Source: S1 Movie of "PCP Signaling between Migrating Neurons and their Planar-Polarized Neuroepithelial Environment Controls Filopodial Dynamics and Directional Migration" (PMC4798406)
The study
The authors ask how planar cell polarity (PCP) proteins act in the migration of facial branchiomotor neurons (FBMNs) in the zebrafish hindbrain. These neurons arise in rhombomere 4 and normally move posteriorly to rhombomere 6. Vangl2 is a transmembrane core PCP protein.

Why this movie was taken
Antibody staining could not separate Vangl2 in FBMN membranes from that in surrounding cells, so GFP-Vangl2 was expressed mosaically in FBMNs and filmed live by spinning-disc confocal microscopy. The embryo is wild type apart from the transgenes, about 24 hours post fertilization according to the matching figure. Green is GFP-Vangl2 (added protein, not the endogenous one). The embryo also carries Tg(isl1:mRFP), a red membrane marker of branchiomotor neurons, but only green is visible in the frames checked. Single panel; one frame every 45 s, played at 4 frames per second. No clock, label or scale bar is visible, and orientation is not stated.

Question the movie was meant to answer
Where is GFP-Vangl2 in a living FBMN, and does its distribution change over time in relation to the cell's protrusions?

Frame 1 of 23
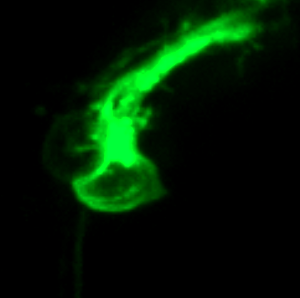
A facial branchiomotor neuron bears a broad, branched process studded with fine filopodia, and its GFP-Vangl2 fills both. In zebrafish these neurons are born in rhombomere 4 and crawl posteriorly to rhombomere 6, exploring neuroepithelial cells and each other with actin-rich protrusions. Vangl2 is a four-pass membrane protein; in planar-polarized epithelia it sits on one side of each cell and opposes the Frizzled complex. Migrating neurons lack a fixed junctional belt, so the question is whether Vangl2 marks particular protrusions, and when.

Here the tagged protein outlines the rounded soma and is excluded from a dark interior, probably the nucleus, as expected for a membrane protein. It is far stronger at the neck and along the thick process, where saturation hides any differences. That neck pool is probably partly Golgi and vesicles carrying new protein outward, though stacked membrane would also look bright. Short filopodia along the neck and shaft, and around the far end, already carry Vangl2. A faint thin fibre below the soma may be an axon or belong to another cell, and a dim neighbour expresses little. Without orientation, I can't call the thick process leading; these neurons usually move without a prominent leading process and play out an axon behind them (PMC2857861), so it could be the trailing side. One frame shows location, not whether Vangl2 precedes, follows or outlasts a protrusion.

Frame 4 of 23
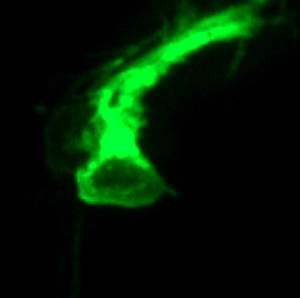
The neuron is remodelling its filopodia within a couple of minutes while soma and thick process stay in place, so it is sampling its surroundings without clear net movement. One filopodium near the far end of the process lengthened, briefly carried a brighter GFP-Vangl2 spot at its tip, then shortened slightly and lost the spot, or left focus. Another, reaching from the neck across the dim neighbour, forked and then collapsed to a diffuse stub. The free corner of the soma, meanwhile, drew out into a thin spike.

Growth at this pace fits actin polymerizing at filopodial tips, with retraction when it slows or adhesion fails. Vangl2 is present in both growing and shrinking protrusions, so presence alone does not mark either state. In spinal commissural growth cones, Vangl2 has been reported at filopodial tips; one passing spot here only hints at that. Spots that came and went over the soma are probably trafficking vesicles, though surface membrane folds are possible.

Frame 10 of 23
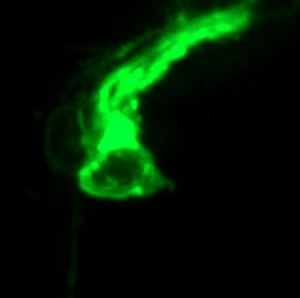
The neuron is withdrawing two filopodia, and both show GFP-Vangl2 gathering at the tip before they are lost. The spike on the free corner of the soma first lengthened and thinned, then carried a tip spot about twice as bright as its shaft (marked by the authors' arrow), and one step later survives as a stub of roughly half the length without a distinct spot. The filopodium near the far end of the process shortened stepwise, ended in a broadened, slightly brighter tip in the arrowed image, and has now collapsed to a nub; its earlier, stronger tip spot also came when it was longest. This ordering fits Vangl2 marking, or perhaps helping to trigger, the switch from growth to retraction, probably through actin disassembly or lost adhesion. It differs from spinal commissural growth cones, where elongating or stable filopodia are reported to have high tip Vangl2 (PMC5154073). Two examples cannot separate it from membrane bunching at a collapsing tip, or from a focus change.

A new fine filopodium appears beside the dim neighbour. Bright puncta repeatedly changed position around the nucleus, consistent with vesicle traffic. The soma rounded slightly toward its neck, too little to call migration.

The arrowed image is one time point held as a still, so only about 2.25 min separate this image from the previous note's.

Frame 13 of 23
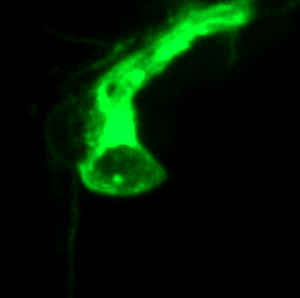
The neuron has now fully retracted the spike on the free corner of its soma. The blunt stub first shortened to a point holding a small bright GFP-Vangl2 spot, then merged within one step into a smooth edge with no spot left behind. Tip enrichment thus appeared at the spike's full reach and perhaps again at its final collapse, and ended in complete loss of this protrusion. The fine filopodium beside the dim neighbour also collapsed within one step, leaving small bright knobs at its base that faded into a ragged edge. That could be Vangl2 concentrating as it withdrew, or simply membrane bunching.

Meanwhile, the far end of the process put out a new thin filopodium, already long when first visible, with weak Vangl2 and no obvious tip spot, and another long, fine one became clearer along the shaft's opposite side. Withdrawal and growth thus run side by side in one cell.

A large round Vangl2 body appeared between the neck pool and the shaft, and later one lay nearer the shaft. If they are the same, a carrier may be moving outward, though I can't trace it. A bright punctum near the retracting corner was likewise replaced by one beneath the nucleus, possibly an endosome carrying Vangl2 inward, but no link to the spike tip is visible.

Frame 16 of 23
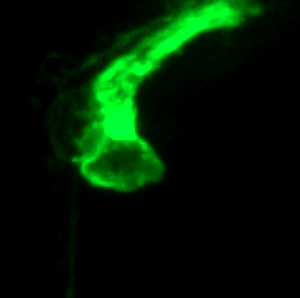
The neuron has shifted its exploration to the side of the neck and soma facing the dim neighbour, where a ragged, sheet-like protrusion carrying GFP-Vangl2 now spreads over that cell and a short, bright spike projects from the adjacent soma corner. Branched actin probably supports the sheet and bundled actin the spike. Just beforehand, an extension of the bright neck pool gave way to a separate round punctum along this edge, which then vanished. A carrier delivering Vangl2-bearing membrane is possible, but fusion was not resolved.

At the far end of the process, the thin filopodium shrank within one step to a stub, which persists faintly without a clear tip spot, while a blunter protrusion extended ahead with a brighter end. Tip enrichment is thus neither evident in every retraction nor obviously confined to it, though faint tips could be missed. On the shaft's opposite side, the long, fine filopodium was replaced by shorter, branched ones. The former spike corner stays blunt, and the soma's small shift is shared by the neighbour, so it is not clear migration.

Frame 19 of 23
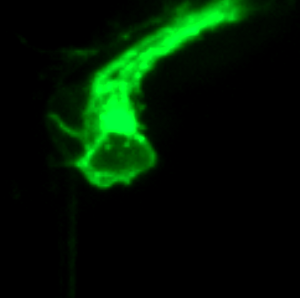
The neuron has replaced its ragged sheet with a slender filopodium reaching over the dim neighbour, continuing to probe that side. The sheet was gone within one step, leaving the filopodium already extended past the neighbour's far rim, about two thirds of a soma width from the neck; it then lost roughly a third of that reach over two steps while brightening along its length and bending. It may be a bundled-actin rib left as the sheet collapsed, new growth, or a process entering focus. GFP-Vangl2 lines its shaft without a distinct tip spot, so retraction can begin without local tip enrichment; the overall brightening could be membrane packed into a shorter protrusion.

The short spike on the nearby soma corner also vanished. A bright Vangl2 spot then appeared there, and the corner drew out into a point with a faint, fine extension. Here local enrichment came before outgrowth, which weakens a simple retraction-marker reading, though folded membrane could also look bright.

At the far end of the process, the blunt protrusion has withdrawn and the filopodial stub is gone. On the shaft's opposite side, a fine filopodium now has a thick, Vangl2-bright base. Fresh puncta over the nucleus fit continuing vesicle traffic, and the free side of the soma has drawn in, a shape change rather than clear migration.

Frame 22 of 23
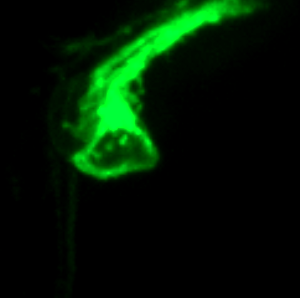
The neuron is withdrawing its probes, and the two over the dim neighbour show GFP-Vangl2 at or near the tip. The slender filopodium shortened quickly, then more slowly, staying bright along its outer part while its base faded; what remains is a stub with a small knob. On the nearby soma corner, the faint extension disappeared as a bright, blunt tip formed, then the corner shrank to a short point and rounded off. The outgrowth I described there was therefore brief, and its bright spot is weak evidence that Vangl2 promotes growth. On the shaft's opposite side, by contrast, a fine filopodium lost its faint outer part while Vangl2 stayed concentrated in its thick base. The pattern again fits enrichment around retraction, though collapsing membrane would concentrate any membrane protein.

Large round Vangl2 puncta appeared along the soma rim and changed position between frames; now the clearest lie over the nucleus, probably endosomes or secretory carriers. The neck pool has stretched into a cone continuous with the shaft, consistent with redistribution toward the process, though the pool also lengthened and shortened earlier and is saturated. Fine curved filopodia persist along the neck's free side, while the soma base flattened without clear migration.

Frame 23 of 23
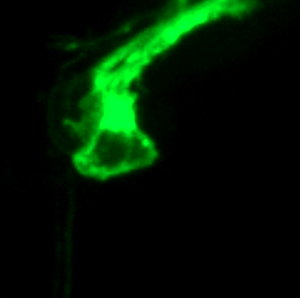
The neuron's neck pool of GFP-Vangl2 has drawn back within one 45 s step into a compact block, separated from the bright shaft by a dimmer, streaked zone. The cone I read as redistribution toward the process was therefore short-lived. Golgi-derived carriers may move in and out of this zone, but a slight focus change could also break the link, since the shaft just beyond it dimmed too.

The fine curved filopodia along the neck's free side have almost gone, with no tip spot caught, so they either collapsed quickly or left focus. The stub over the dim neighbour persists with its small knob, so tip enrichment need not mean immediate disappearance. The puncta over the nucleus vanished and one bright spot now sits on the free-side soma rim, probably a vesicle, though not traceably the same one.

Overall, Vangl2 is dynamic and sometimes gathers at tips around retraction, most clearly in the arrowed spike; this one cell cannot show cause.

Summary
A facial branchiomotor neuron continually builds and withdraws probes, probably actin-based, while GFP-Vangl2 sits in its surface membrane, moves through likely vesicles and fills a persistent neck pool. In the first 2.25 min, filopodia grew from the far end of the thick process, and a spike grew from the free soma corner. The arrowed image is one time point held for four frames, so later times are counted without the repeats and the film spans about 14.25 min. The soma spike gained a Vangl2-rich tip at about 3.75 min, was a stub at 4.5 min and was gone by 6 min. By 9 min a sheet spread over the dim neighbour, replaced by a slender filopodium at 9.75 min. That filopodium lost about a third of its reach by 11.25 min and was a knobbed stub by 13.5 min, which persisted at 14.25 min. The soma and thick process kept their basic arrangement, and most of the soma's shift was shared by the neighbour, so migration is not established. Known work places Vangl2 in planar polarity signalling; linking it here to actin disassembly or lost adhesion is my inference.

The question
Partly. GFP-Vangl2 lies along the soma membrane, thick process and filopodia, in mobile puncta and in the bright neck pool (frames 1, 10 and 23), and its distribution changes within minutes. The clearest link to protrusions is the arrowed spike: a tip about twice as bright as the shaft, then shortening and loss (frames 6 to 12). A far-end filopodium also had a tip spot at its longest (frame 3) and a weaker one before it collapsed (frames 6 to 10), and frames 19 to 23 add retractions with signal at or near tips. Exceptions exist: a second far-end filopodium was lost without a clear spot (frames 13 to 18), a growing protrusion had a bright end (frame 16), the slender filopodium began shortening without a tip spot (frames 17 to 19), and its stub persisted. So enrichment is associated with some retractions, but neither exclusivity nor cause is shown. Spinal commissural growth cones reportedly have high tip Vangl2 in elongating or stable filopodia (PMC5154073), so the relation may depend on cell type. Without a visible membrane reference, bunched membrane or focus could mimic enrichment.

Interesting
1. The brightest GFP-Vangl2 pool stays between nucleus and thick process in every frame shown. It could be Golgi and secretory traffic aimed at the process, although overexpression or stacked membrane could contribute. Moderate confidence in position, low in identity. Test with a Golgi marker, unsaturated imaging and photoconverted Vangl2.

2. The neuron repeatedly probes over the dim neighbour (frames 1, 10, 16, 19 and 23), with filopodia and a sheet. Contact may sustain local protrusion or recruit Vangl2. Low to moderate confidence, since overlap in projection need not mean contact. Test by labelling both membranes in 3D, then ablating the neighbour or removing its Vangl2.

3. Everything trackable shifts the same way between frames 1 and 23: the soma base by about 0.4 of a soma width, the thick process by about 0.3, the neighbour by about a quarter and a small isolated speck by about a fifth. Most of this is therefore probably drift or tissue growth. The remainder, about a tenth of a soma width relative to the process, could be a soma shape change or a slight advance toward it. The shift is clear, the cause of the remainder unknown. Test by tracking many labelled neurons against stationary neuroepithelial nuclei.

